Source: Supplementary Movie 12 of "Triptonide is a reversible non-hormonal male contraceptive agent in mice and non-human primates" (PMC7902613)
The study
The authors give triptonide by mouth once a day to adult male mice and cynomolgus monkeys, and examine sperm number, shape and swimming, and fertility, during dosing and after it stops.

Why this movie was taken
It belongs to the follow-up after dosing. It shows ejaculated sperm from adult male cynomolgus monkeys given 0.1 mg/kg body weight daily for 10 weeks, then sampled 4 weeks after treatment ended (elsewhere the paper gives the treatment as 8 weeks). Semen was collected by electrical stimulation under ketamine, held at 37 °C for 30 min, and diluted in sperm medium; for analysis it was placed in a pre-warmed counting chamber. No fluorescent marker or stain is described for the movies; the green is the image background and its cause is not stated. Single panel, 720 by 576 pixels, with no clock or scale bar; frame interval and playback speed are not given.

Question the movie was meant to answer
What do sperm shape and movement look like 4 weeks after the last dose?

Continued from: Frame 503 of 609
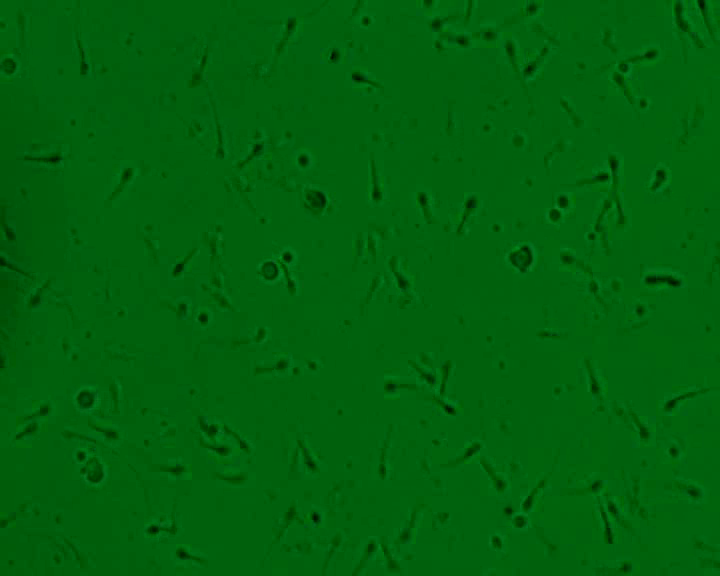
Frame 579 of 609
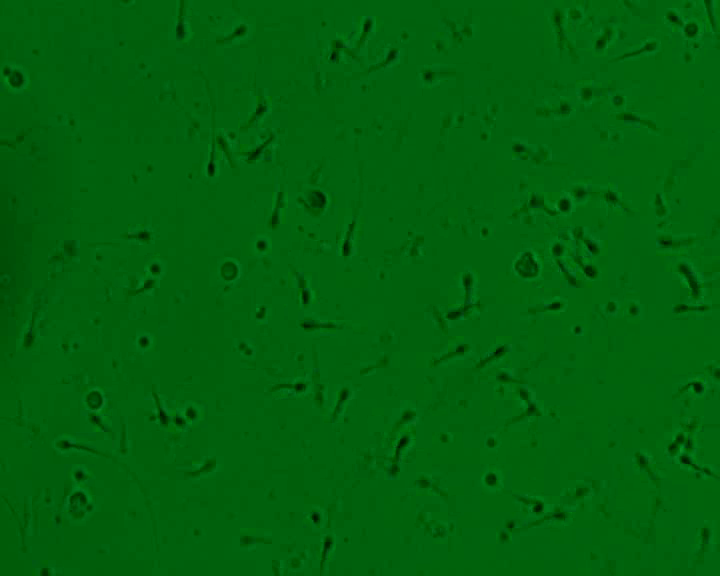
These sperm remain progressively motile, with new cells replacing most of the earlier swimmers around the nearly stationary irregular and central round cells. Several have just gathered beside the irregular cell, too recently to distinguish crossing from binding.

The thick body turns steeply, swings back toward horizontal, then turns steeply again, so my reading that it turns mostly one way no longer holds. One sperm crosses it before the return swing, and others overlap it into a beaded outline before the last turn. Pushing by swimmers therefore regains weight, though residual beating remains possible. Its return to a single rod again shows passing cells as the source of the beads.

Three non-progressive sperm keep long, aligned tails and shift only slightly: the freed curved-tailed one near the irregular cell, the second curved-tailed one beside the lower round cell, and the straight-tailed one above the central cell. Their persistent stillness supports immotility without an obvious folding defect. The paler round cell drifts farther from the stuck central cell, as a free cell would.

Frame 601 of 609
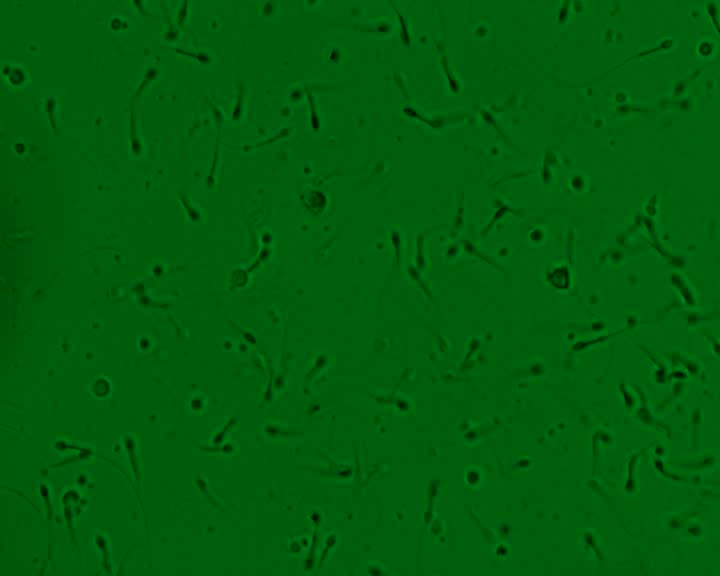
These sperm keep swimming progressively nearly to the movie's end. The group beside the irregular round cell moves off it, tightens into a knot farther away, then spreads apart, so crossing explains it better than binding. One aligned swimmer meanwhile advances head-first past other sperm, as sustained flagellar thrust would allow.

The irregular cell barely moves until a swimmer reaches its side head-first, tail trailing behind; the cell then shifts by about its own diameter in the direction that sperm was heading. This looks like a push from flagellar thrust, and it brings the cell up against the faint, still curved-tailed sperm. A crowd persists near the field's edge, but its arrangement keeps changing; I cannot exclude brief tangling. The thick body swings modestly and regains its single rod after a sperm passes alongside, still without travelling.

The second curved-tailed sperm, near the lower round cell, holds its place while another crosses it, and the straight-tailed one creeps slightly headward, so both still look immotile.

Overall, four weeks off drug, most sperm here swim and many look well aligned. That fits recovery, but this movie alone has no comparison or counts to prove it.

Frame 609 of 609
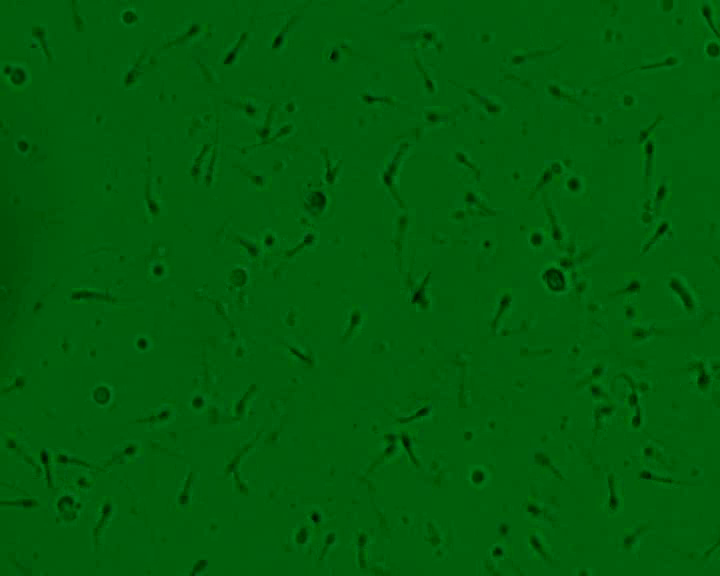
These sperm remain progressively motile to the end, with swimmers replaced across the field even in this short interval. The crowd near the edge, where I could not exclude tangling, loosens and largely clears, so brief crossing now fits better. The irregular round cell stops moving once the swimmer that pushed it has gone, and lies rounder beside the faint midpiece of the immotile curved-tailed sperm before another sperm's head reaches its edge. That pushing contact did not last either.

Below these, one sperm keeps its head sharply angled to a trailing tail while edging slowly toward the bent end. Because the hook persists as the cell moves, it is a better candidate for a bent neck than most, though overlap with a round body remains possible. The second curved-tailed sperm stays with its neighbouring round cells, and the straight-tailed one hardly moves; both still look immotile. The thick body scarcely turns, and its nature stays unresolved.

The final frames leave my conclusion unchanged: active swimming and many aligned cells fit recovery, alongside a non-progressive minority.

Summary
These macaque sperm convert ATP into flagellar bending, presumably through dynein, and a head in line with the tail directs that thrust into forward travel. Already by frame 37 most had changed places while the round bodies beside them moved little. Opposite headings at frame 49, and round cells drifting in opposite directions later, argue against one current carrying the cells. Swimmers recovered their course after turns and contact (frame 61) and pushed or stirred round cells; near frame 597 one met the irregular cell head-first and the cell moved ahead by about its own diameter. Most crowds dispersed, including the star-like cluster of frame 263, which formed around a motionless sperm and came apart by 269; this favours crossing traffic over agglutination. A minority made little or no headway. One curved-tailed sperm could be followed almost throughout: it drifted tail-first by frame 195, rested beside the irregular round cell until about frame 327, then very probably lay free near it to the end, still not swimming. A second curved-tailed sperm low in the field and a straight-tailed one above the central cell also stayed. Times are frame numbers because the interval is unknown.

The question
Four weeks after the last dose, most sperm in this field swim progressively (frames 1–37, 49, 61 and 203 show this best, and it persists to 609). Many have a distinct oval head aligned with a straight midpiece (frames 1, 263, 609), and clear deformity is uncommon among cells I could judge. Roughly six of about 75 elongated cells or bodies per frame keep their place over 25 frames, and there is one possible bent neck at frame 609. The paper's companion monkey movies give the comparison this one lacks. The area of elongated cells that stays fixed over 25 frames is about 5% here, 6% at six weeks off drug and 17% in the denser 8-week vehicle sample, but 98% after 8 weeks on triptonide. This supports recovery of motility. It remains a comparison of single fields, with unknown frame intervals and no stated match between animals. Shape was not scored, beat shape and fine neck structure are unresolved, and fertility is not tested.

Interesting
First, some sperm with long, aligned tails stay essentially immotile, one of them even after coming free of a round cell (frames 329–609). Shape and motility may therefore be separable: these cells could be dead, short of ATP or axonemally defective. I am fairly sure of the stillness, not its cause, and the vehicle movie also contains sperm that stay in place. Vitality staining, ATP assays and demembranated reactivation, against untreated semen, would test this.

Second, round cells of several sizes persist throughout. They could be leukocytes, shed cytoplasm or immature germ cells, the last suggesting incomplete recovery. Similar bodies are present in the six-week movie and look scarcer in the vehicle one, but that is one field each. Their identity is unknown. Peroxidase or CD45 staining, germ-cell markers and DNA content would distinguish them, with counts before, during and after dosing.

Third, a thick rod turns repeatedly without travelling (frames 37–609), often as swimmers strike it, and one sperm stays hooked at 609. Either could be a leftover spermiogenesis defect; confidence is low, since the rod may be two joined bodies turned passively and the hook an overlap. High-magnification imaging, membrane and DNA stains, and electron microscopy would decide.

